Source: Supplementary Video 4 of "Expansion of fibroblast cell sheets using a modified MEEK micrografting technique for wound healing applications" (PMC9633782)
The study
The authors grow sheets of primary human dermal fibroblasts on a temperature-responsive surface, detach them, and place them either on nylon wound dressing (control) or on prefolded polyamide MEEK gauze. The MEEK samples are cut and stretched so the sheet becomes separate square islands, at expansion ratios of 1:3, 1:6 or 1:9. They then test how the cells behave on each fabric.

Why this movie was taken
It is one of the time-lapse recordings used to track cells on the fabrics. Nuclei were stained live with NucBlue; the image is a single greyscale panel, and the fabric is also in the field. The sample was placed sheet side down in a culture dish at 37 °C and imaged with a 10X objective every 10 min; the printed clock runs from 0 to 72 h (433 frames). Scale bar 10 µm. The caption does not name the condition; from file order it is probably MEEK gauze at 1:9, but this is not certain.

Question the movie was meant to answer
Do the fibroblasts change position on the fabric over 72 h, and if so where, when and in which direction?

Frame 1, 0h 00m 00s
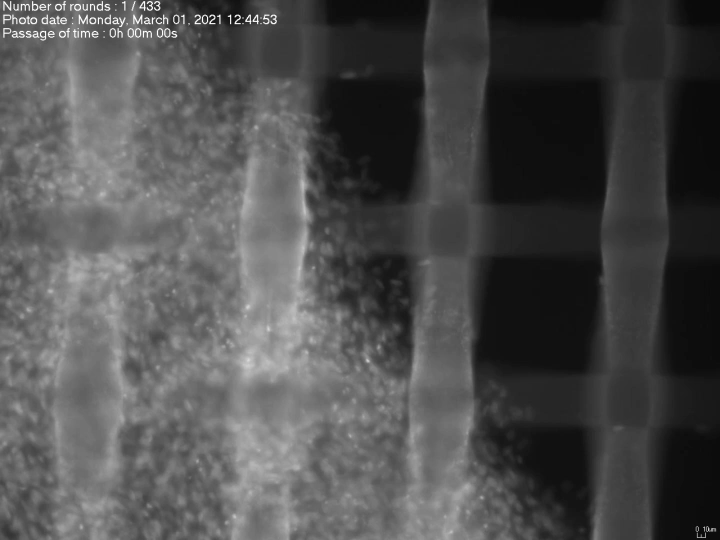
This is a sheet of primary human dermal fibroblasts lifted off its culture surface with its cell contacts and self-made matrix largely preserved, then carried on a woven fabric. NucBlue binds DNA, so each spot marks a nucleus; cell bodies, collagen and fibronectin are unseen. In other cultures, fibroblasts at a free edge polarise outward, extend actin-driven lamellipodia and pull on integrin adhesions, while crowded neighbours are held back by contact inhibition. A detached sheet also tends to contract through actomyosin tension. The movie asks whether cells leave the sheet, and whether they follow the threads, cross the open meshes or settle on the dish below.

At the start, the sheet is dense and has a free margin that runs obliquely: nuclei stop near the second thread in the upper mesh, reach the third thread in the middle mesh and already lie past it in the lowest mesh. Beyond this ragged border the meshes are nearly empty. The fabric here is an open mesh of smooth single threads, whereas the study's three companion recordings, one of them labelled MEEK 1:3, show a tight weave of many-filament bundles. This sample is therefore probably the nylon dressing control, so the border is probably the sheet's own edge rather than the side of a stretched MEEK island. Nuclei fill the openings between threads, so the sheet probably spans them, but one focal plane cannot exclude cells on the dish. Many nuclei are blurred, suggesting an uneven or layered sheet. Scattered small, intense spots may be condensed nuclei of dying cells or debris.

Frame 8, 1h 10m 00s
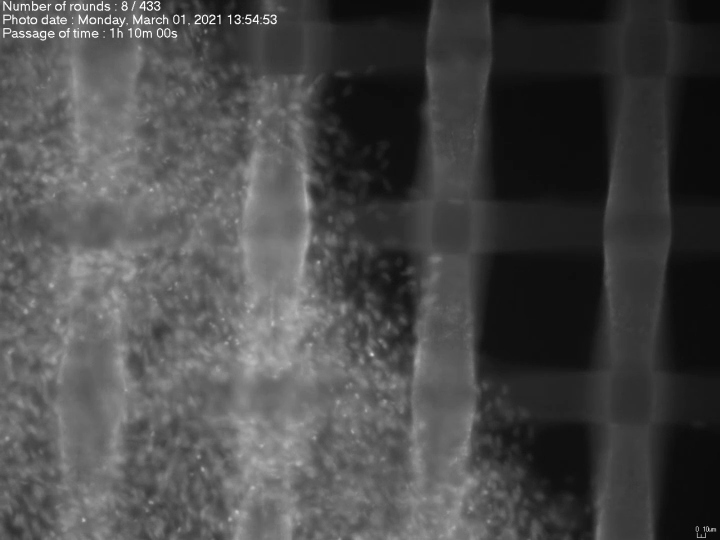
The fibroblasts at the free margin have begun to spread outward, and the sheet's edge does not retract as it would if contraction dominated. In the upper mesh between the second and third threads, nuclei at the border advance about 10 µm beyond the small drift of the fabric, and several now lie ahead of it, separated from their neighbours. Movement is quickest in the first 20 min and then continues at roughly 5-10 µm per hour. The border moves less in the meshes below, and the crowded interior shifts only a micrometre or two.

The sustained part of this pace fits fibroblasts crawling, probably by lamellipodia on integrin adhesions; settling of the sheet could explain the faster start. Cells cannot crawl through medium, so leaders entering an open mesh need a surface, either a thread or, with the sheet facing down, the dish.

At the edge of the fourth thread, well ahead of the sheet, a short bright bar appears at 20 min and becomes a pair of spots at 30 min. This is probably a lone fibroblast in metaphase and then anaphase, although focus was still settling. If so, at least one living cell was outside the sheet from the start.

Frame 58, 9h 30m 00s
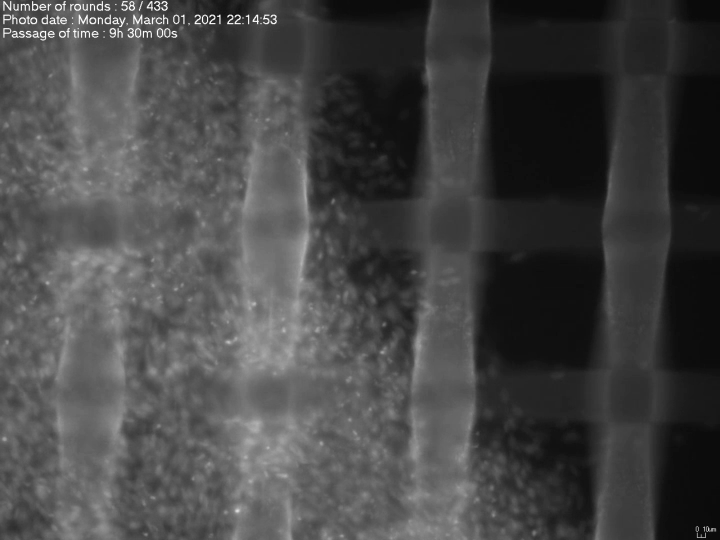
Fibroblasts at the margin are now dispersing outward as individuals as well as advancing as a loose front. In the upper mesh between the second and third threads the number of distinct nuclei rises from about 16 to 26. The first leaders past the third thread travel along the upper cross-thread: one runs on it from the third thread almost to the fourth by about 7 h 30 min at roughly 20 µm per hour, and others follow along its lower edge, while the open meshes on either side stay nearly empty. Passive settling cannot explain hours of directed movement.

The pioneers therefore seem to be guided by the fabric, probably gripping the thread or the dish along its edge. In other work, human skin fibroblasts elongate along single fibres (PMC12300551), which is contact guidance. Freed from crowding, they can polarise and pull away from neighbours.

Some cells at the margin also divide. In the lowest mesh past the third thread, a condensed bar splits into a pair at about 4 h 40 min and again at 8 h, and in the upper mesh a ring-shaped nucleus probably gives a pair near 9 h 10 min. Inside the sheet, nuclear signal falls around some thread crossings, where cells may be leaving or spreading, though defocus or dye fading could contribute. The interior nearest the margin creeps outward by about 5 µm, so the sheet is not wholly fixed.

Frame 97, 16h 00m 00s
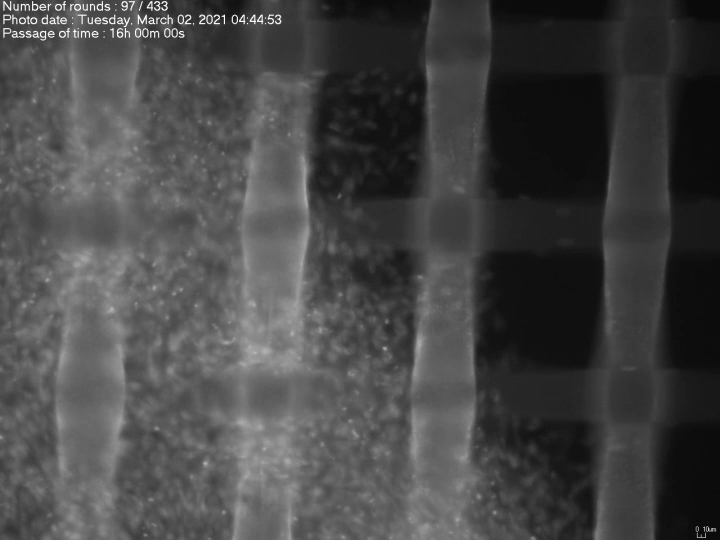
The fibroblasts outside the sheet are now spreading thinner rather than advancing as a filled front. In the upper mesh between the second and third threads, the nuclei that were packed beside the second thread become more widely spaced, some reaching toward the third thread, and several look elongated across the mesh, yet the total number there hardly changes. In the mesh below, the dark patch under the upper cross-thread is space the front has not yet filled rather than a new opening; nuclei are slowly entering it. Lower down, nuclei beyond the third thread extend toward the fourth, and a few lie beyond the third thread higher up, mostly on or beside the cross-thread.

A constant number spread over more space means that redistribution drives most of this expansion. Fibroblasts often repel each other on contact and turn away, which would produce such spacing. Division also contributes: near 13 h, a condensed bar at the upper cross-thread and a condensed nucleus beside the third thread, in the upper mesh, each separate into two spots within ten minutes. Interior nuclei stay crowded with no clear net flow, consistent with neighbours restricting movement.

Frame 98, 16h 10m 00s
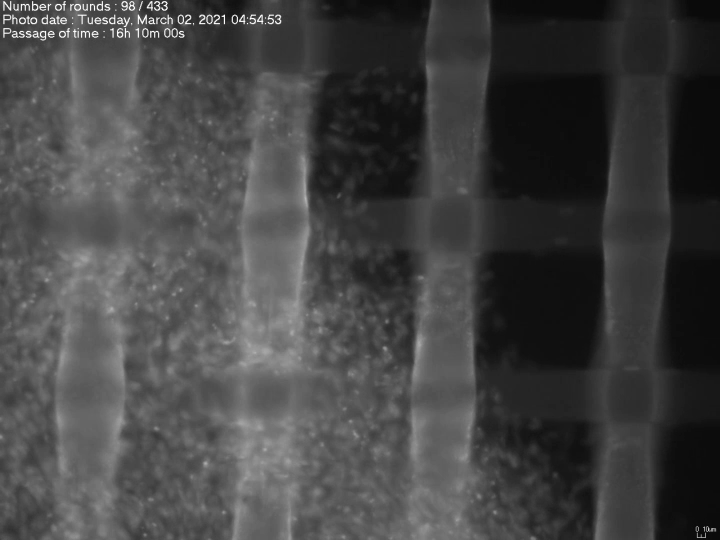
The fibroblasts do not visibly rearrange over these ten minutes. The loose border, the unfilled patch below the upper cross-thread and the few nuclei beyond the third thread all persist, with no convincing new advance or retreat. This is what slow crawling predicts: even at the roughly 20 µm per hour of the earlier leaders, a cell would move only about 3 µm between frames, well under a nuclear length and hard to resolve in these blurred nuclei.

Within the sheet, groups of small intense spots keep the same spacing relative to each other and to the threads, so there is no sudden tearing, contraction or sliding of the sheet here. Those spots are probably condensed nuclei or debris held in the cell layer, so their stillness says little about whether living neighbours are moving. The outward thinning seen earlier therefore probably builds from many small steps rather than abrupt release of cells, although one interval cannot exclude pauses and bursts.

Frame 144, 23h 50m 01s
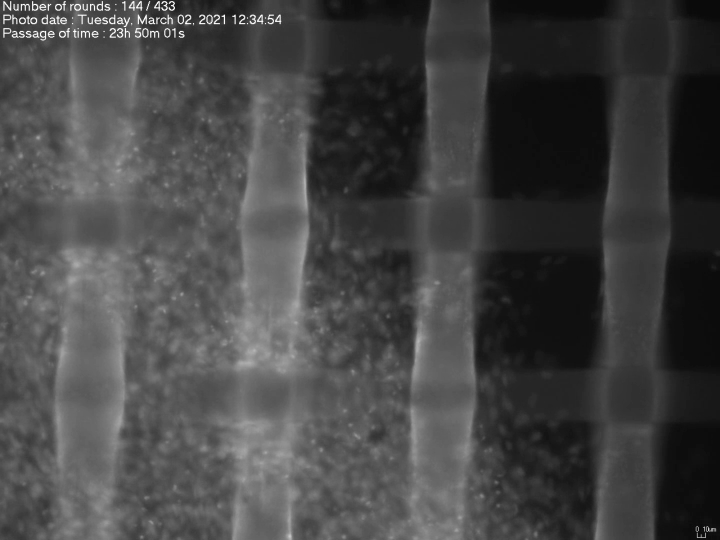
The fibroblasts at and beyond the margin now divide repeatedly while they disperse. Between about 17 h and 22 h 30 min, at least seven condensed nuclei split into pairs about 15 µm apart within ten minutes: two in the upper mesh between the second and third threads, two at the cross-threads bordering it, one in the middle mesh past the third thread and two in the lowest. Many begin as a bar or ring, fitting metaphase plates or condensing nuclei, and the daughters then enlarge and dim as chromatin decondenses. In other cultures, release from crowding lets fibroblasts re-enter the cell cycle, so division probably now adds to the spreading.

In the middle mesh beyond the third thread, distinct nuclei rise from about 4 to 15 and most lie within about 90 µm of the thread, while others continue along the cross-thread toward the fourth. A faint nucleus appears beyond the fourth thread, but it may have come from outside the field.

The sheet behind also loosens: the upper mesh becomes fainter, and from about 20 h a small gap opens gradually below the lower cross-thread, between the second and third threads, as neighbours leave or tension opens a weak spot. Streaked signal strengthens on part of the third thread, so some cells may be attaching to the fabric. General dimming makes falling brightness a poor measure of cell loss.

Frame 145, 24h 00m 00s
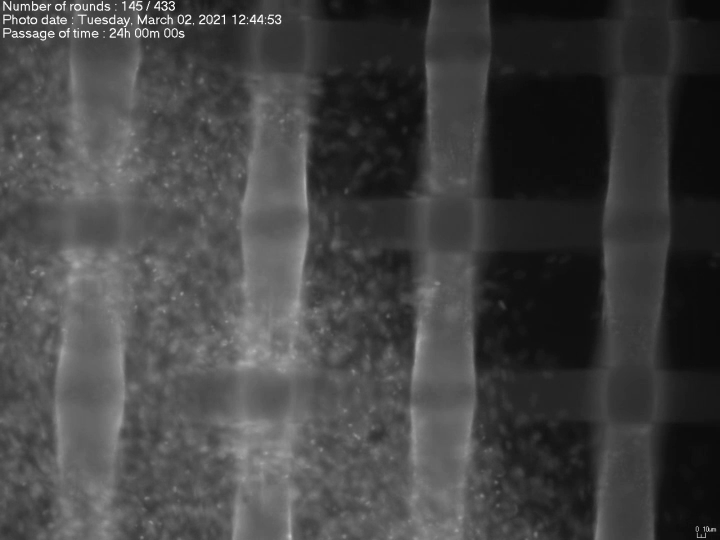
Most fibroblasts hold their arrangement over these ten minutes, as expected when each crawls only a few micrometres between frames, but one outlying cell is in mitosis. Beyond the third thread, in the middle mesh, a nucleus that had been brightening has become a short, narrow, intense bar while its neighbours stay unchanged. That shape fits chromosomes lined up on a metaphase plate seen edge-on; a focus change would have sharpened the neighbours too, and a dying nucleus would more likely round up or fragment. Paired daughters in later frames would confirm it.

The gap below the lower cross-thread stays the same size, which argues against a fast tear running through the sheet. Its slow opening fits cells and matrix yielding gradually, though one interval cannot exclude a pause. Around the second thread, the crowded nuclei and the streaked signal beside its crossing also stay in place, so the interior neither flows toward the margin nor contracts visibly. The other outlying nuclei remain dispersed, with no clear advance.

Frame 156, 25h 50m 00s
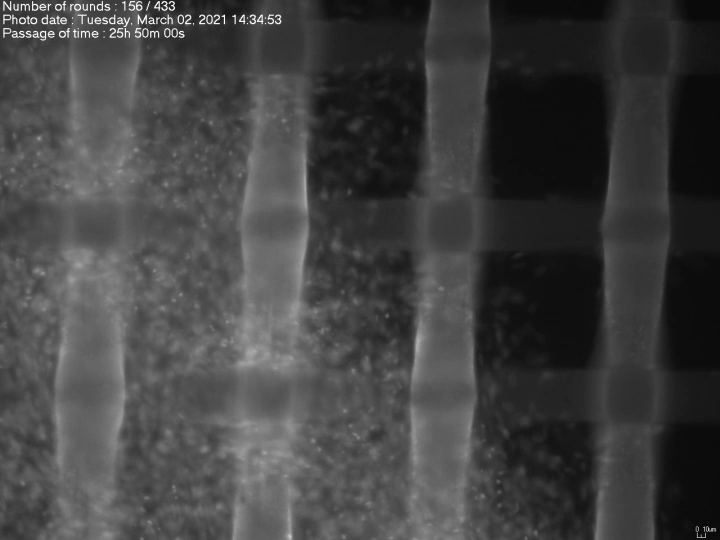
The outlying fibroblast beyond the third thread, in the middle mesh, has divided. The bar seen at 24h 00m becomes two small bright spots about 18 µm apart, one on each side of it, by 24h 10m. They keep roughly that spacing while enlarging and dimming through 24h 40m, and then merge into the ordinary nuclei around them. Bar, symmetrical pair, then swelling within 40 min is the sequence of metaphase, anaphase and daughter chromatin decondensing, and neither a dying nucleus nor a focus change would produce it. Together with the earlier divisions near the margin, it shows that cells outside the sheet are proliferating as well as crawling.

Just past the third thread near the lower cross-thread, some nuclei now look drawn out roughly along the thread, suggesting cells stretching or turning parallel to the margin. The outer front advances little, and the small gap in the sheet persists without clear widening.

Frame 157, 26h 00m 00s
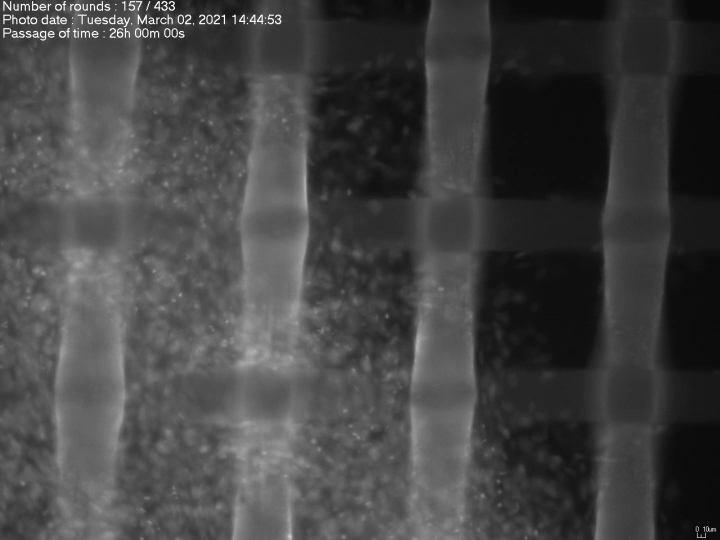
The fibroblasts hold their positions over these ten minutes, with no clear advance at the margin and no net flow inside the sheet. Between the first and second threads, the crowded nuclei keep nearly the same arrangement, and small intense spots stay in place relative to them and to the fabric. This stillness is consistent with neighbours and shared matrix restricting movement, but any crawling of a micrometre or two would be lost in such blurred nuclei.

Around the second thread's lower crossing, the streaked signal also persists without visible contraction or tearing, so tension across the sheet is probably near balance on this timescale. Slight brightening of some nuclei and of a streak near the third thread's upper crossing is more likely a small focus change than chromatin condensation or new attachment. Beyond the third thread, the cells remain dispersed, and this interval adds no evidence for or against the probable division.

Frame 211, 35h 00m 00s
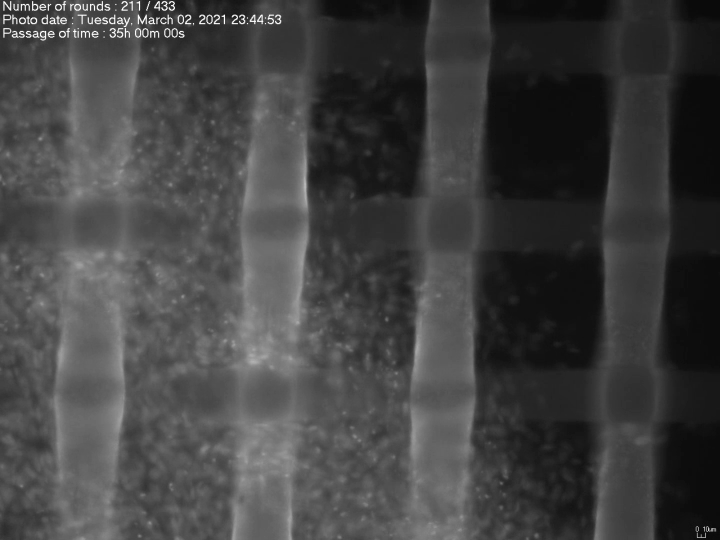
The fibroblasts continue to spread out, and the first of them pass the fourth thread. Near that thread's lower crossing, a nucleus moves across much of the thread from about 31h to 35h, at roughly 10 µm per hour, and by 35h a few nuclei lie beyond it in the lower meshes. This is direct evidence that single cells can traverse a thread. Beyond the third thread, nuclei in the middle mesh become more scattered and reach farther out, and the upper mesh, almost empty until now, gains several, many close to the cross-threads. This fits cells crawling away from crowding, guided in part by fabric edges, while contact repulsion keeps them apart.

Division continues at the margin: pairs emerge from condensed nuclei near 26h 10m beside the second thread, and near 29h both in the patch under the upper cross-thread and past the third thread. That patch neither clearly enlarges nor closes, so arrivals and births there roughly balance departures.

Around the second thread's lower crossing, the arched streak gives way to compact spots between about 29h and 30h 30m, and the streaks just below it fade. Cells may be rearranging there, or some may be dying with condensed chromatin, but a focus shift could contribute. The crowded interior still shows no clear net flow.

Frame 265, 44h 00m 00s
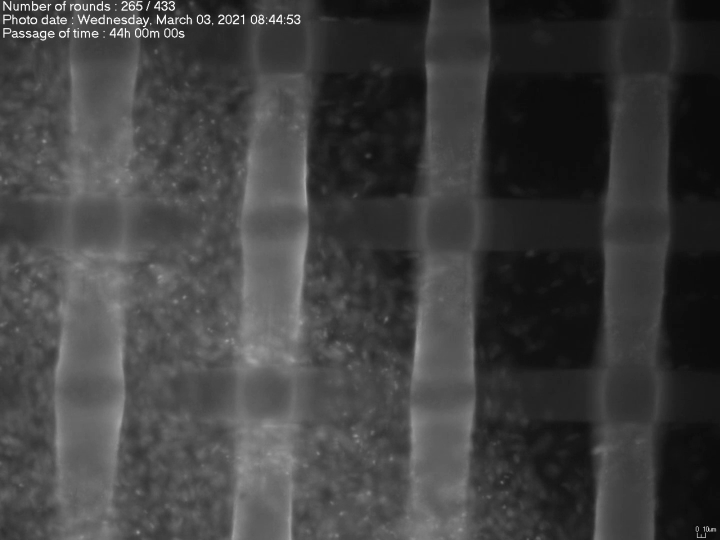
The fibroblasts keep moving outward, and nuclei now appear beyond the fourth thread in every mesh in view, most in the lowest one. Beyond the third thread, nuclei spread farther across the middle mesh, with a quarter of them more than about 110 µm out and close to the fourth thread, while the upper mesh holds only a few. Just past the fourth thread, a bright nucleus probably gives rise to a pair near 37h 30m, so cells that reach this far can probably divide.

Behind the leaders, in the patch under the upper cross-thread between the second and third threads, nuclei fill the side toward the second thread slightly, but the side beside the third thread becomes emptier. Cells there are probably leaving faster than neighbours replace them.

At the fourth thread, the compact signal weakens around 38h, then returns as short streaks by 42h 30m, possibly one or more stretched cells gripping the fibre, or a focus change.

Beside the first thread, the bright band below its upper crossing dims and compact spots gather next to it, suggesting local rearrangement or condensed nuclei. Elsewhere, the crowded interior shows no strong coherent flow.

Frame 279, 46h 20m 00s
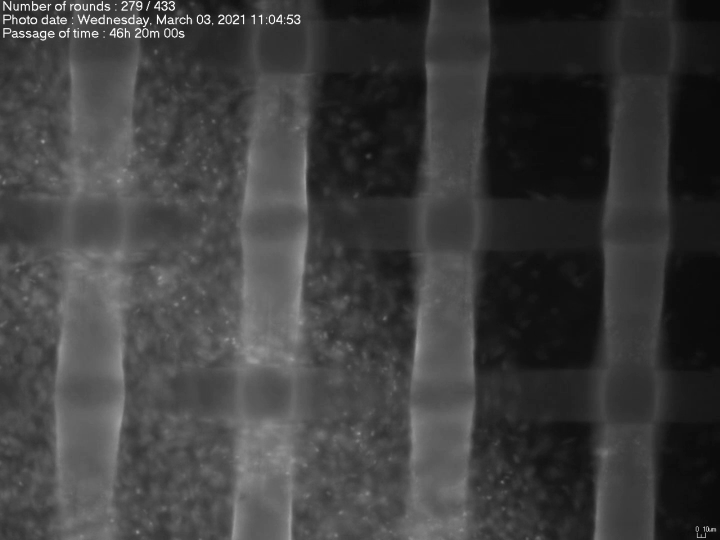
The fibroblasts beyond the margin are mostly shifting locally, and one divides in view. In the middle mesh past the third thread, just below the upper cross-thread, a dim nucleus condenses into a short bright bar at 45h 40m to 45h 50m. At 46h two bright spots sit about 18 µm apart on either side of where the bar lay, and by 46h 20m they have enlarged and dimmed. The followed parent, the symmetrical split and the decondensing daughters match the division near 24h, and two cells passing through focus would not do this. Fibroblasts that have left the sheet are therefore still proliferating on the second day.

In the upper mesh beyond the third thread, a few faint, drawn-out nuclei lie along the cross-thread, perhaps guided by its edge. The streak on the fourth thread shortens to a compact bright spot, as if a cell there had drawn in or turned, though focus could contribute. Behind the margin, the remaining opening does not clearly close, and the interior shows no net flow.

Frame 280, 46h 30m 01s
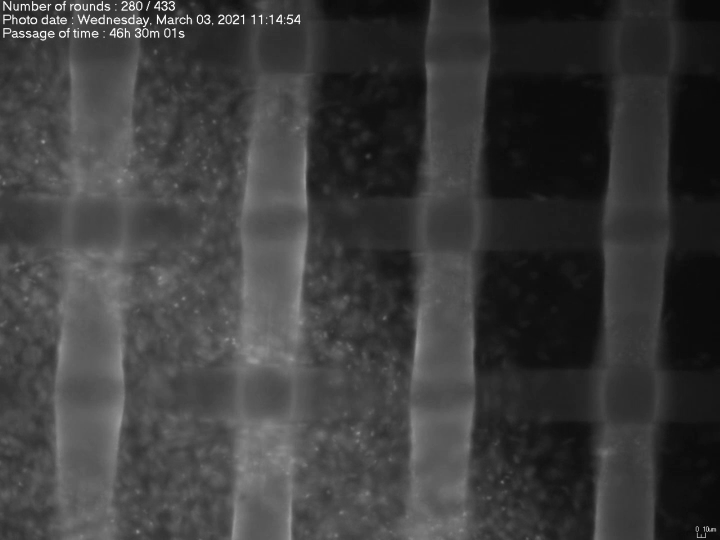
The fibroblasts hold their arrangement over these ten minutes, with no resolvable advance at the margin and no net flow in the sheet. Between the first and second threads, the crowded nuclei and the small intense spots among them keep their spacing. The compact spots and short streak at the second thread's lower crossing also stay in place, so the sheet is not visibly tearing or contracting there.

Compact spots were first noted at that crossing around 30h. If these are the same ones, they have lasted far longer than the roughly one hour that mitotic chromatin usually stays condensed, which favours dying nuclei or trapped debris over dividing cells. Their identity over that time is not secure.

Beyond the third thread, one daughter of the cell that divided at 46h is still visible as a round, dimmer nucleus, and the other is a faint spot near the cross-thread. They are returning to interphase chromatin, in clear contrast to the unchanging compact spots in the sheet.

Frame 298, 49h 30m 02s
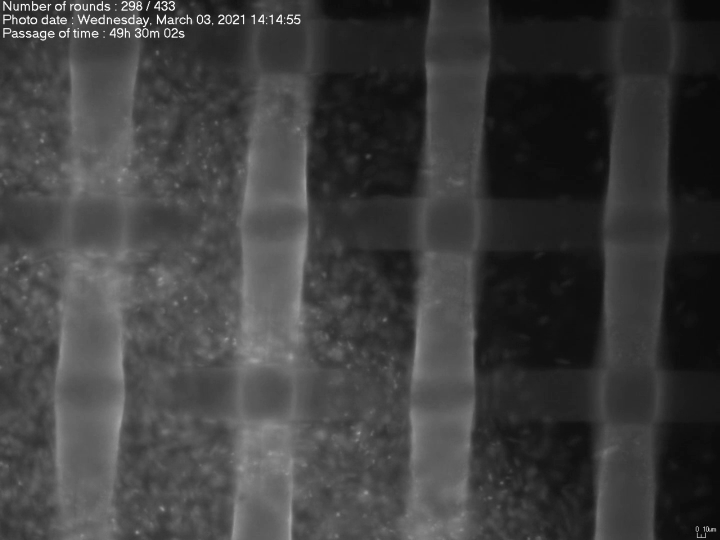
The fibroblasts keep shifting locally while the outer meshes fill slowly. In the upper mesh past the third thread, eight or nine separate nuclei are now spread across the opening, some beside the fourth thread, and in the middle mesh a few drawn-out nuclei sit well out toward the fourth thread. Several more lie beyond the fourth thread in all three meshes. These fit slow crawling by elongated, polarised cells, although their routes are not secure. Near 48h 40m, a nucleus just beyond the fourth thread in the upper mesh probably divides, first as one bright spot and then as two that separate and dim.

At the fourth thread, the compact spot left at 46h 20m lengthens into an oblique streak by about 48h and persists. This renews the possibility that a stretched cell is holding the fibre. A short streak also brightens on the third thread above its upper crossing, perhaps another cell there or a focus change.

Inside the sheet, the small intense spots between the first and second threads barely move over three hours, which favours trapped condensed nuclei or debris. The interior neither flows nor visibly contracts.

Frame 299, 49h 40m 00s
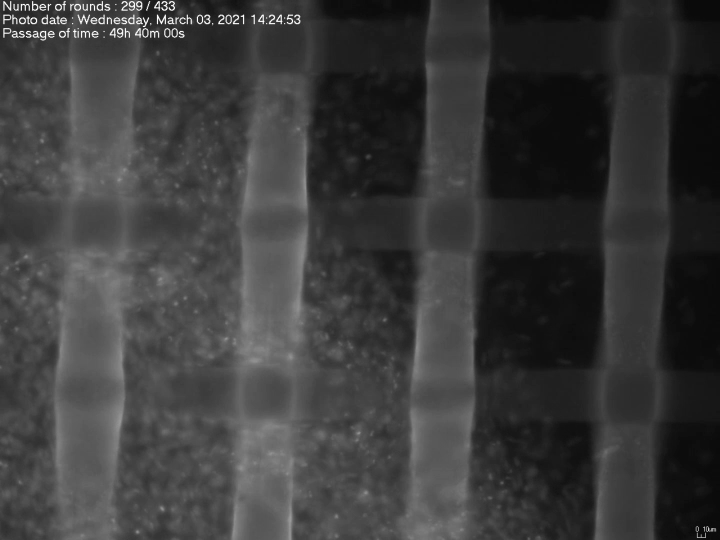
The fibroblasts hold their arrangement over these ten minutes, with no resolvable advance beyond the margin and no net flow or contraction in the sheet. Between the first and second threads, the crowded nuclei and the small intense spots keep their spacing, including closely paired spots just above the second thread's lower crossing. The candidate divisions near 24h and 46h changed within about 20 minutes, so the unchanged spacing of these pairs gives no sign of anaphase and fits trapped condensed nuclei or debris better, although ten minutes alone cannot settle it.

The oblique streak on the fourth thread and the short one on the third also persist. They are therefore not single-frame flicker, but persistence does not show that cells are gripping the fibre. Outlying nuclei stay dispersed, as expected if each crawls only a micrometre or two between frames.

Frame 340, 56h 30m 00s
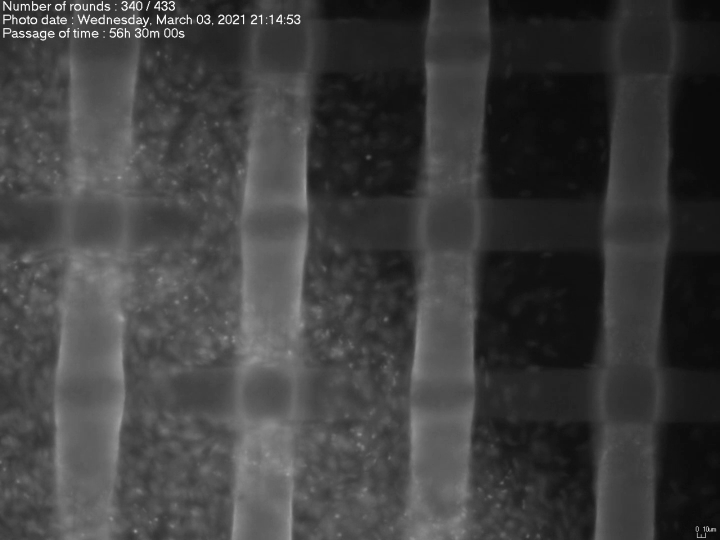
The fibroblasts keep spreading slowly into the outer meshes. In the upper mesh past the third thread, distinct nuclei rise from about 9 to 12 and are scattered across the whole opening. Beyond the fourth thread, sparse nuclei persist and the lowest mesh stays the most populated. In the middle mesh numbers hardly change and nuclei move only 2 µm per hour or so, so movement there is mostly local. Near 53h, a bright nucleus in the upper mesh, just above the upper cross-thread, probably divides into two.

Behind them, the opening beside the third thread under the upper cross-thread changes little, so neither crawling nor division is refilling it quickly.

The oblique streak on the fourth thread shifts inward across the thread from about 50h and fades by 54h, which looks more like a cell crawling over the fibre or leaving focus than lasting grip. The short streak on the third thread also disappears. A compact spot emerges at the first thread's edge around 52–53h and persists, too long for a mitotic nucleus, so it is probably a condensed nucleus or debris. Compact spots below the second thread's lower crossing dim, while those above it largely stay put. The interior shows no strong coherent flow.

